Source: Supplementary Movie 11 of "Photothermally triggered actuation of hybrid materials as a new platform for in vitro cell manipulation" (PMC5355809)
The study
The authors make a cell culture surface of stiff polymer microplates standing in a temperature-responsive hydrogel (PNIPAAm) loaded with gold nanorods. The nanorods absorb near-infrared light and release heat; the material is designed so that a focused laser acts on the gel and microplates locally. They test it with live D1 ORL UVA mouse mesenchymal stem cells.

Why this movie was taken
It is one of the cell micro-manipulation trials, with low laser power (about 4 mW, 808 nm) and a low nanorod content (15% v/v of stock). Once applied, the stimulus is held continuously. The same location is viewed in two modes, one at a time in a single panel: epifluorescence (cells labelled with CellTracker Green CMFDA, shown in grey) and reflected brightfield (microplates, seen from above as rows of short bars). The first frame is epifluorescence and the last is brightfield. It is a segment of a longer recording, played at 4x speed; fluorescence was recorded at 5 frames per s. No clock is printed. Scale bar 10 µm.

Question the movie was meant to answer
What happens to the microplates and to the cells above them when the laser is applied at one spot, where, and how quickly?

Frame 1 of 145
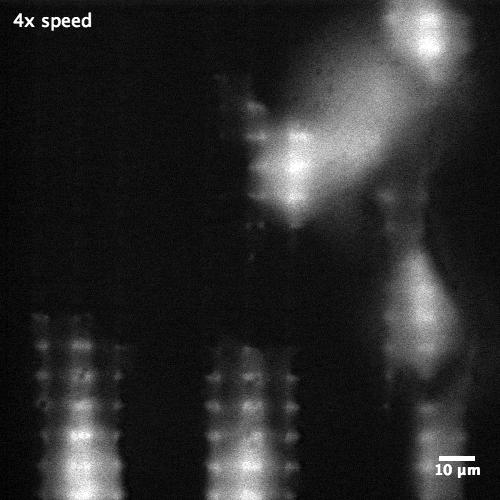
These mouse mesenchymal stem cells sit on stiff microplates anchored in a PNIPAAm gel, and they normally hold their shape by pulling on their attachments with actomyosin. CellTracker Green CMFDA is trapped in the cytoplasm of living cells after esterases and thiol coupling act on it, so its brightness roughly reports cytoplasmic thickness and an intact membrane, not adhesions or force. When near-infrared light heats the nanorods, PNIPAAm passing its transition temperature is known to expel water and shrink. That should move the embedded plates and strain any cell attached to them. The test is whether this pull stays local, and how fast plates and cells follow it.

For now the cells are well spread and dye-filled. Two lie along columns of plates, their margins scalloped with bright points at regular intervals, probably where cytoplasm grips or fills around the plate edges. Another cell stretches obliquely between columns, its blurred middle perhaps spanning the gap out of focus, with a brighter end fixed on plates. A tapered cell nearby sends a thin, faint extension toward it, which suggests tension between anchor points. The plates themselves are not imaged in this mode, and a single frame shows neither the laser spot nor any response, so this serves as the reference state.

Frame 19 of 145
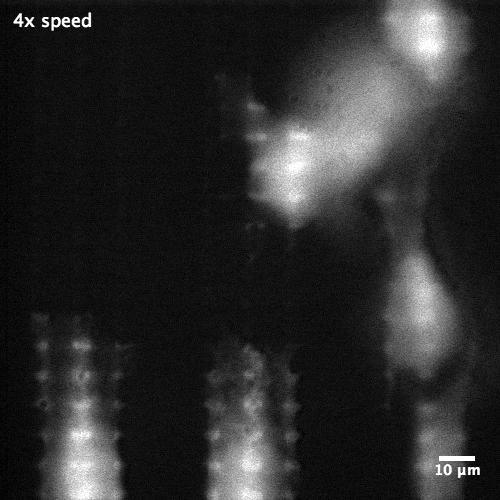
The cells hold their anchorage until about frame 17, then the system makes its first abrupt response, centred on the free end of the cell on the middle lower column. From frame 17 to 19, about 0.4 s if every recorded frame is kept, the regular bright points there turn dim and granular, and those nearest the tip start to move along the column, away from the cell body, by about 0.5 µm. Points further back on the same cell move less than 0.2 µm. Something this sudden is too fast for crawling or adhesion remodelling. It fits gel collapsing just beyond the free end, which would draw the nearest plates toward it and lower the thin cytoplasm over them.

The other cells change at the same moment but more weakly: the oblique cell's suspended middle begins to brighten. That probably reflects a small change in height or focus across the field. The oblique cell keeps its grip and outline, and every cell retains its dye, giving no sign of gross membrane rupture. The plates and laser spot are not imaged here, so the heating site is inferred from where the pull is strongest.

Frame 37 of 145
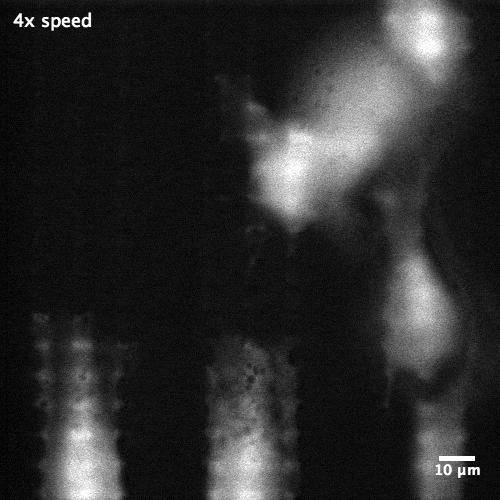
The gel is now pulling cells toward a centre between the middle column's cell and the oblique cell. Over about 3.6 s, if all frames are kept, the plate-spaced margin points nearest the middle cell's free end advance along the column until they stand about 2.4 µm from where they began. The next points back have moved about 1.6 µm, then 0.8 and 0.5 µm. Across the gap, the threads and lower tip of the oblique cell move the opposite way, about 1-1.4 µm toward the same place. Focus drift or a stage shift cannot bring points together from both sides, so a local contraction of the PNIPAAm carrying the plates is the likely cause.

The middle cell's points also fade progressively, and small dye-free spots sharpen in its thin end, probably vesicles or vacuoles that exclude the tracer. These spots travel the same way, so the cytoplasm is carried along with its attachments. The fading and the brightening of the oblique cell's suspended middle add a change in height, by gel sinking or focus. The left column's far points stay put, while its near edge has shifted about 0.7 µm. All cells keep their dye and show no sign of detaching.

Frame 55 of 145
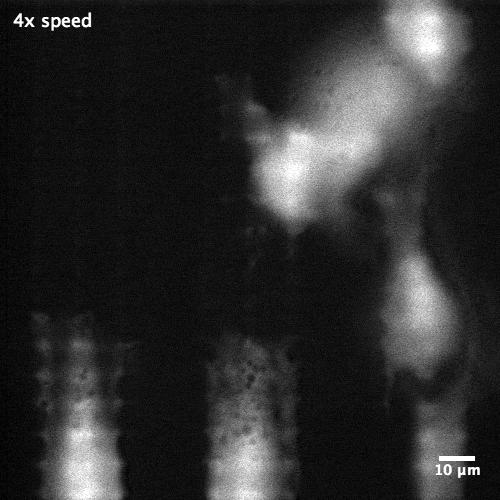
The pull continues but is slowing, with the plates nearest the collapse still leading. Over roughly another 3.6 s, if all frames are kept, the points nearest the middle cell's free end gain about 1 µm, reaching about 3.5 µm in total, and the next points back reach about 2.3, 1.2 and 0.7 µm. Because each point has moved further than the one behind it, the stretch of cell between them is being lengthened along its column. The oblique cell's threads and lower tip creep on in the opposite direction, to about 1.3-1.9 µm.

The dye-free spots in the middle cell move with the points, so its cytoplasm is carried by its attachments. A pull that starts abruptly and then decelerates over seconds suits gel losing water around a steadily heated spot, since water must drain through the network, although slow spreading of heat would look similar. Focus changes may account for the softening of the margin points, but not for this two-sided approach. The oblique cell neither recoils nor rounds up, so its anchors probably still hold, and dye retention argues against gross membrane damage.

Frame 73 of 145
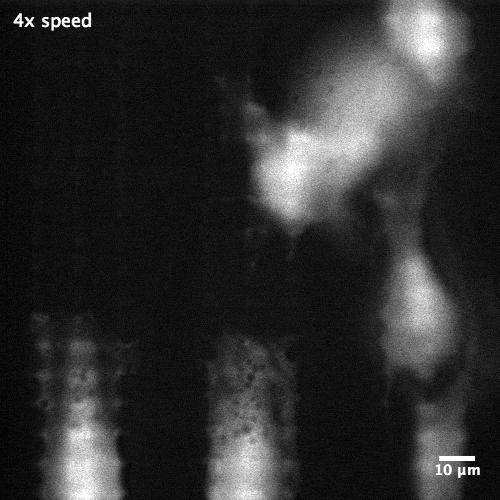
The contraction is approaching its limit: over about 3.6 s, if all frames are kept, the points nearest the middle cell's free end creep only about 0.4 µm further, to almost 4 µm in total. The points behind them reach about 2.8, 1.5 and 1 µm, and the threads and tip of the oblique cell have come about 1.6-2.3 µm from the other side. The nearest points follow a roughly exponential approach with a time constant near 4 s, and the more distant ones lag, as expected if the deformation spreads outward through gel that drains slowly.

The cells yield to this strain and do not release it. The spaces between successive attachment points in the middle cell are now about 0.6-1.2 µm longer than at the start, an extension of roughly 7-15% along the column, while nothing recoils or rounds up. The oblique cell keeps its gripping end and the tapered cell its thin neck. Dye-free spots stand out more clearly toward the middle cell's thicker body. They are more likely existing vesicles coming into focus than new vacuoles, since they drift with the cell and the cytoplasm around them stays dye-filled.

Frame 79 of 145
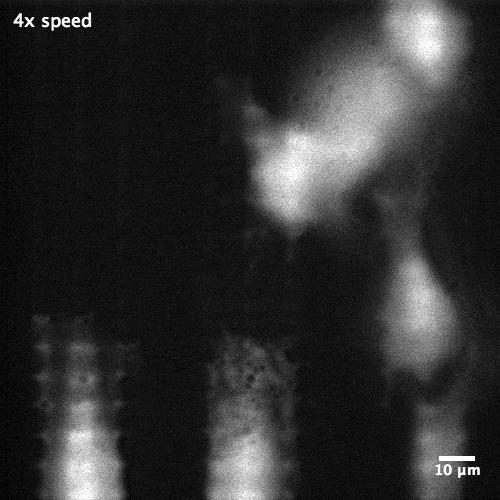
The contraction has effectively levelled off: through frame 78 the points along the middle column's cell stay where the pull has brought them, almost 4 µm from their starting positions at the free end. The heated gel therefore seems to have reached a steady shape, with the cell still held in its stretched state.

Between frames 78 and 79, about 0.2 s if all frames are kept, the cells change in appearance together. In the middle cell, the dye-free spots toward the thicker body begin to vanish into smooth cytoplasm, while a cluster near its free end stays visible. The tapered cell's neck and the threads beneath the oblique cell blur at the same moment. Vesicles cannot empty or move this fast together, and this change is as large far from the free end as near it, unlike the earlier pull. A focus step is therefore the likely cause, not a new collapse. The free end may stay sharp longer because it lies at a different height, perhaps on plates the gel has lowered or tilted. Dye is retained and outlines hold, so anchorage and membranes show no gross failure.

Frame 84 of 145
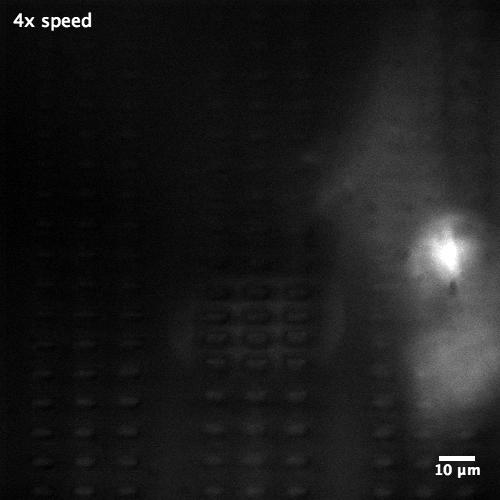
The plates now show the contraction that the cells have been reporting. As the view switches to brightfield at frame 84, a block about three plates wide and four rows deep in the middle column, at and just beyond the cell's free end, stands drawn together, its rows about a quarter closer than those below. Those lower rows are spread to about 9 µm, against about 8 µm in the left column. This matches the places to which the cell's attachment points had already moved, so the collapse was established before the switch. A faint ring outlines the patch, probably the edge of shrunken or sunken gel. The nanorods' heat thus seems to drive water out of PNIPAAm over only tens of micrometres.

Between frames 79 and 83 all the cells blur progressively and shift slightly together, as expected if the microscope is being refocused. At the free end of the middle cell the pitted mesh gives way to bright clumps by frame 80. This is probably cytoplasm at a different depth, around the crowded plates, and not fresh bunching, because the tip does not advance suddenly. The cells keep their dye and outlines until the switch.

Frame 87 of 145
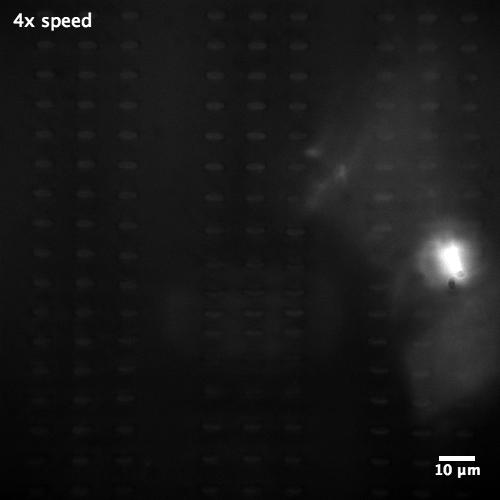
The collapsed patch is still contracted and now shows its wider strain field: a shrunken centre that stretches the gel around it. As the focal plane sweeps to bring the distant plates into view, three central rows of the middle column stand about 5.5 µm apart, against about 8 µm in the left column. Rows just above and below are spread to about 9-10 µm. More regular spacing returns within about three rows, as expected if cooler, swollen gel resists the pull.

Rows below the centre almost vanish, probably because those plates tilt or drop on the slope of a dimple. The seemingly tighter centre than at frame 84 may only reflect tilted plates viewed at another height, so continued shrinkage is unproven.

Hazy cell-like glows near the right column keep roughly their places, but brightness in this mode cannot report dye retention or cell health.

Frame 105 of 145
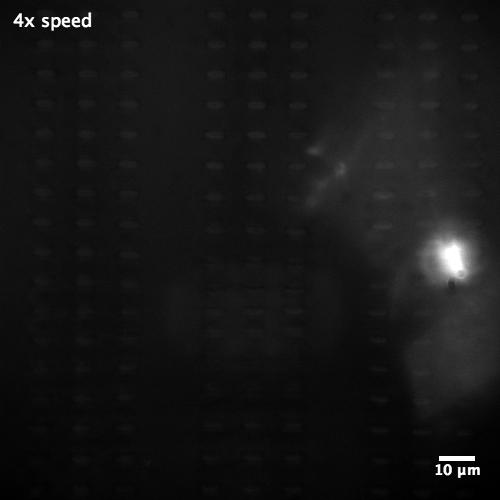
The collapsed gel patch is held rather than growing: the plates stay crowded in the same small area of the middle column, and no new rows are drawn in. That fits continuous heating, in which nanorod heat production is balanced by conduction into the surrounding water, so the shrunken zone stops spreading.

Within the patch, the central rows keep their tight spacing of about 5.5 µm, and each stays within about 0.4 µm of its earlier level. The gel therefore neither relaxes nor tightens measurably, although the patch's plates fade and blur, probably because tilted plates are seen at another height. The stretched rows on either side also hold at about 9-10 µm, so swollen gel still carries the pull.

The left column keeps nearly even spacing, so most of the strain is confined to the middle column's surroundings. The cell-like glows and streak near the right column neither retract nor visibly change shape, so any strain reaching them is probably small, though the cell over the patch cannot be followed in this mode.

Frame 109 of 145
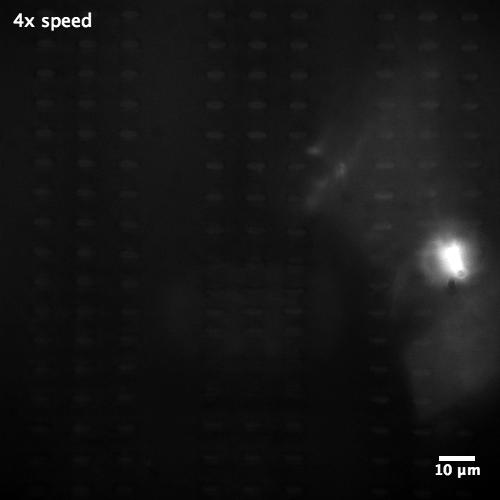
The gel patch stays collapsed without visibly growing, as a heated zone would if nanorod heating and heat loss to the surroundings are balanced. The contracted rows in the middle column remain crowded at the same levels, and the faint haze flanking them keeps about the same width, so the boundary between shrunken and swollen PNIPAAm is not spreading detectably. The plates inside the patch are dim, but the rows that can be made out show neither relaxation nor further tightening. The left column stays nearly evenly spaced, so most of the strain remains around the patch.

The cell-like streak and haze near the right column keep their shape and place, and neither retract nor extend. So short a hold cannot exclude slow remodelling of adhesions, and this mode does not report dye retention or cell health.

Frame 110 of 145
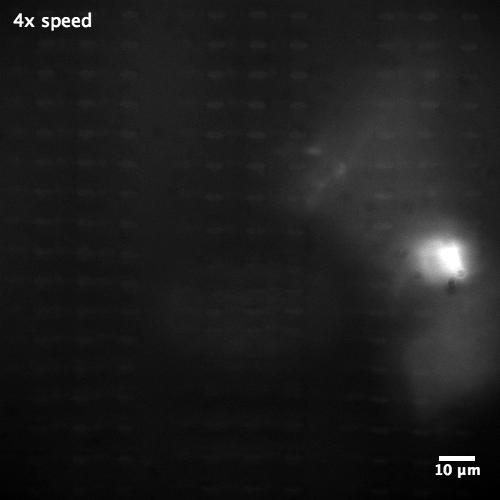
The gel and cells show no resolvable response over this single frame step, about 0.2 s if every frame is kept. The contracted patch in the middle column has faded almost completely, but what remains of its rows lies at the same level, so nothing indicates that the PNIPAAm has re-swollen and released its plates. Plates in all three columns smear sideways together while their rows keep their positions. A local gel pull would instead draw neighbouring plates toward one centre, so a brief stage or optical disturbance is more likely.

The bright glare over the right column widens at the same moment, yet adjacent plates keep roughly 8 µm spacing. That argues against a second collapse there, and the glare is probably reflected light rather than the heating site. The cell-like streak softens but stays in place, with no sign of retraction. Its faded texture therefore says nothing about adhesion or cell health.

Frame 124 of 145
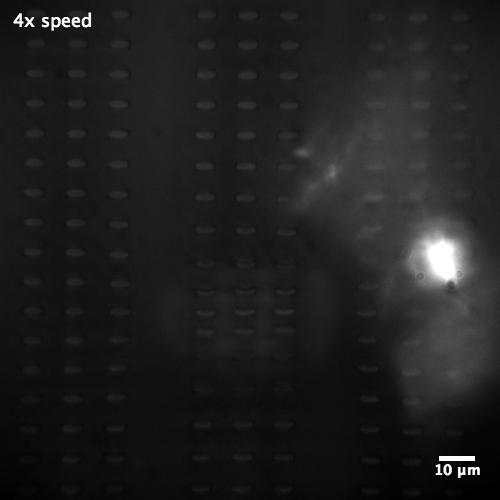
The gel patch is still collapsed and its grip on the plates has not loosened. By frame 111 the contracted rows of the middle column are back in view, about 5.5 µm apart at the centre with stretched rows of 9-10 µm on either side, and they hold that way to frame 124. All three columns and the cell-like haze have moved sideways together by about 3 µm, so the smear and fading at frame 110 came from a shift and refocus of the view, not from re-swelling, and heat input and loss still look balanced.

The sharper plates show that the pull reaches the neighbouring columns. The right column's plates nearest the patch bow toward it by roughly 1-1.5 µm and stand closer together, about 7.5 µm apart against 8.5 µm beyond. Plates on the left column's inner edge are drawn along the column toward the patch's level by less than 1 µm. Swollen gel thus seems to pass a weak pull outward.

The cell-like streak and haze near the right column neither retract nor change shape, so any cell there probably tolerates this small strain, though this mode cannot show its adhesions or health.

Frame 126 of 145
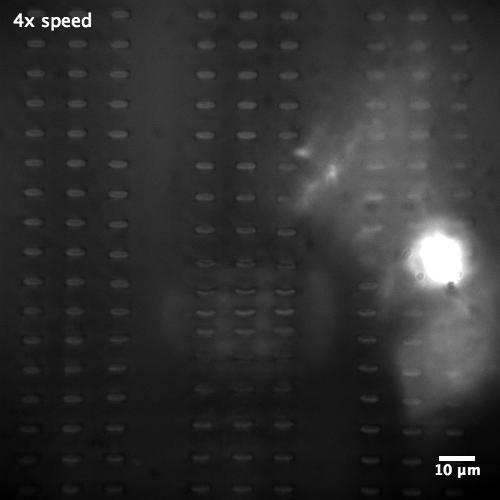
The gel patch holds its collapsed shape, with no new movement over about 0.4 s if every frame is kept. All three columns, the cell-like haze and the glare brighten together while the plates stay in place, so this is a change in illumination or exposure and not extra heating or a cell response.

The added light shows more of the existing strain. A faint row just below the tight centre is now easier to see, about 7 µm from its neighbour, and the row above the centre sits about 7.5 µm away. Spacing therefore grades from about 5.5 µm at the centre, through roughly 7 µm, to stretched gaps of 9-10 µm on both sides. This graded profile suits shrunken PNIPAAm pulling on swollen gel around it, probably with heat falling off outward. The dim lower plates are still there, probably tilted or lowered.

The cell-like streak near the right column neither retracts nor extends.

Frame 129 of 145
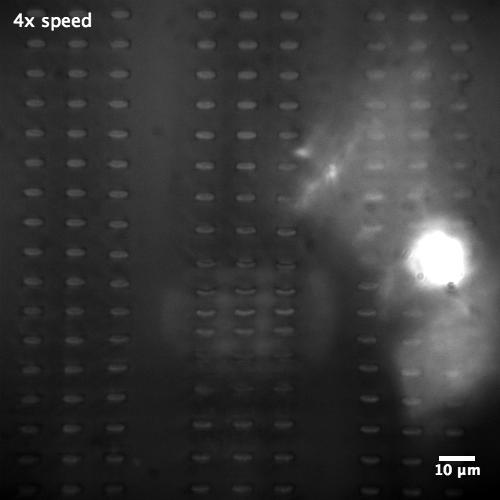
The collapsed gel patch and the cells hold steady over this interval, about 0.6 s if every frame is kept. The middle column's tight rows, the faint row beneath them and the stretched gaps on either side all stay at the same levels, and the nearest plates of the right column keep their slight bow toward the patch. The swollen gel therefore carries the same pull as before, with no detectable creep or release, as expected if laser heating and heat loss remain balanced.

The whole field brightens a little more, plates and cell-like haze alike, so this is again illumination or exposure and not added heating. The cell-like streak and the haze near the right column keep their margins, giving no sign of retraction under the sustained strain. Slower adhesion remodelling would not show in so short a time, and the cell over the patch still cannot be followed.

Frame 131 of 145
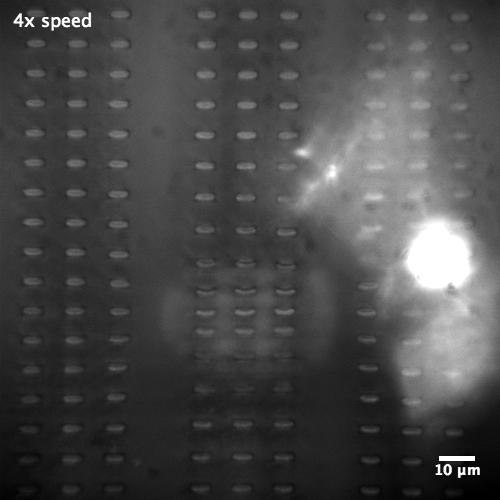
The collapsed gel patch and the cells hold still over about 0.4 s, if every frame is kept. The middle column's tight and stretched rows stay at the same levels, and the right column's nearest plates keep their slight bow, so the swollen gel is neither creeping nor releasing its load. The whole field brightens again, and the glare widens as it saturates, with no plates drawn toward it, so neither change indicates extra heating.

The added light makes the patch itself easier to see: pale haze fills the gaps between its plates, and curved bands flank it, outlining an area about 48 by 28 µm. PNIPAAm is known to turn cloudy above its transition as dense polymer domains scatter light, so the haze probably marks collapsed gel, though reflection from a sloping dimple could look similar. Its edges do not advance, which fits balanced heating and heat loss.

The cell-like streak and haze near the right column show no retraction.

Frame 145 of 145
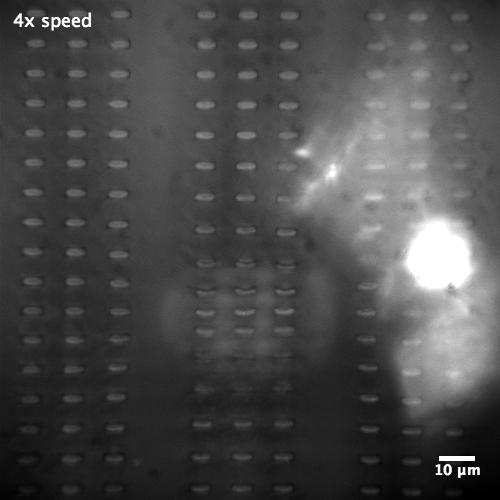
The collapsed gel patch and its surroundings stay in mechanical steady state to the end of the segment, with no visible change over these 14 frames. The tight central rows, the stretched gaps on either side and the right column's slight bow all hold their positions, and the pale haze marking the patch does not spread. Continuous heating therefore appears to keep the PNIPAAm shrunken without recruiting more gel, probably because heat loss to the surrounding water matches nanorod heating. The gel's slow tightening, which took several seconds while the cells were imaged, has left no detectable creep here.

The cell-like streak and haze near the right column keep their margins, so there is no sign of retraction under the small sustained strain. Whether the cell over the patch is still gripping its plates, or is intact, remains unknown because its dye is not imaged here. Durations in brightfield are also less certain than in fluorescence, the only mode with a stated frame rate.

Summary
Stem cells grip stiff plates set in PNIPAAm. Nanorods turn near-infrared light into heat, and warmed PNIPAAm is known to expel water and shrink, drawing plates together. Until frame 17 (about 3.4 s, if every fluorescence frame is kept) the cells were still, with the middle cell's plate-spaced points about 8 µm apart. At frames 17-18 the free end of that cell changed abruptly, and its points began moving toward a site just beyond the tip. The nearest moved almost 4 µm by frame 73, those behind about 2.8, 1.5 and 1 µm, while the oblique cell's threads and tip came about 2 µm from the other side. Focus and height changes were superimposed, including refocusing from frame 79. At the brightfield switch (frame 84, about 17 s) the plates stood where the cell's points had moved to. The patch then held to frame 145: central rows about 5.5 µm apart, flanking gaps 9-10 µm, left column near 8 µm. Heating and heat loss were probably balanced. Cells kept dye and anchorage until the switch.

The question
The movie answers this largely. Where is clear: plates crowd within a hazy patch about 48 by 28 µm, at and just beyond the middle cell's free end, with gaps stretched on either side and a slight pull on the neighbouring columns (frames 84, 87, 111-145). How quickly is answered through the cells' attachment points: a response appears within one frame interval, about 0.2 s, between frames 17 and 18, then tightens with a time constant near 4 s for the nearest points and longer for distant ones, levelling off by about frames 64-73. Laser onset is not marked, so the delay after switching on is unknown, and the plates themselves were not imaged while they moved. The cells follow passively: cytoplasm and dye-free spots are carried with the plates, and the middle cell is lengthened by roughly 7-15% between points. Neighbours neither recoil nor round up, and dye is retained up to frame 83. Later cell condition is unknown.

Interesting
First, the patch compresses its centre but stretches its surroundings, so one cell can be squeezed at its tip and pulled along the rest. The stretch between the middle cell's points is measured; whether the cell senses it is a guess. Imaging dye and plates together, with a tension or calcium reporter, would test it.

Second, the pull starts abruptly but takes seconds to finish, and more distant points lag. Slow drainage of water through the gel probably sets this pace, though slow spreading of heat could too. Confidence is moderate. Mapping temperature and plate position together, at several patch sizes, would separate them. Micrometre-thick PNIPAAm films can respond within milliseconds (PMC9059119), so thickness should matter.

Third, dye-free spots appear in thin cytoplasm of the middle and left cells. They are probably existing vesicles or vacuoles revealed by the change in height, since those in the middle cell move with the plates; heat-induced vacuolation is less likely. Confidence is moderate. Z-stacks with a membrane or lysosome marker, compared with nanorod-free gel under the same laser, would decide.

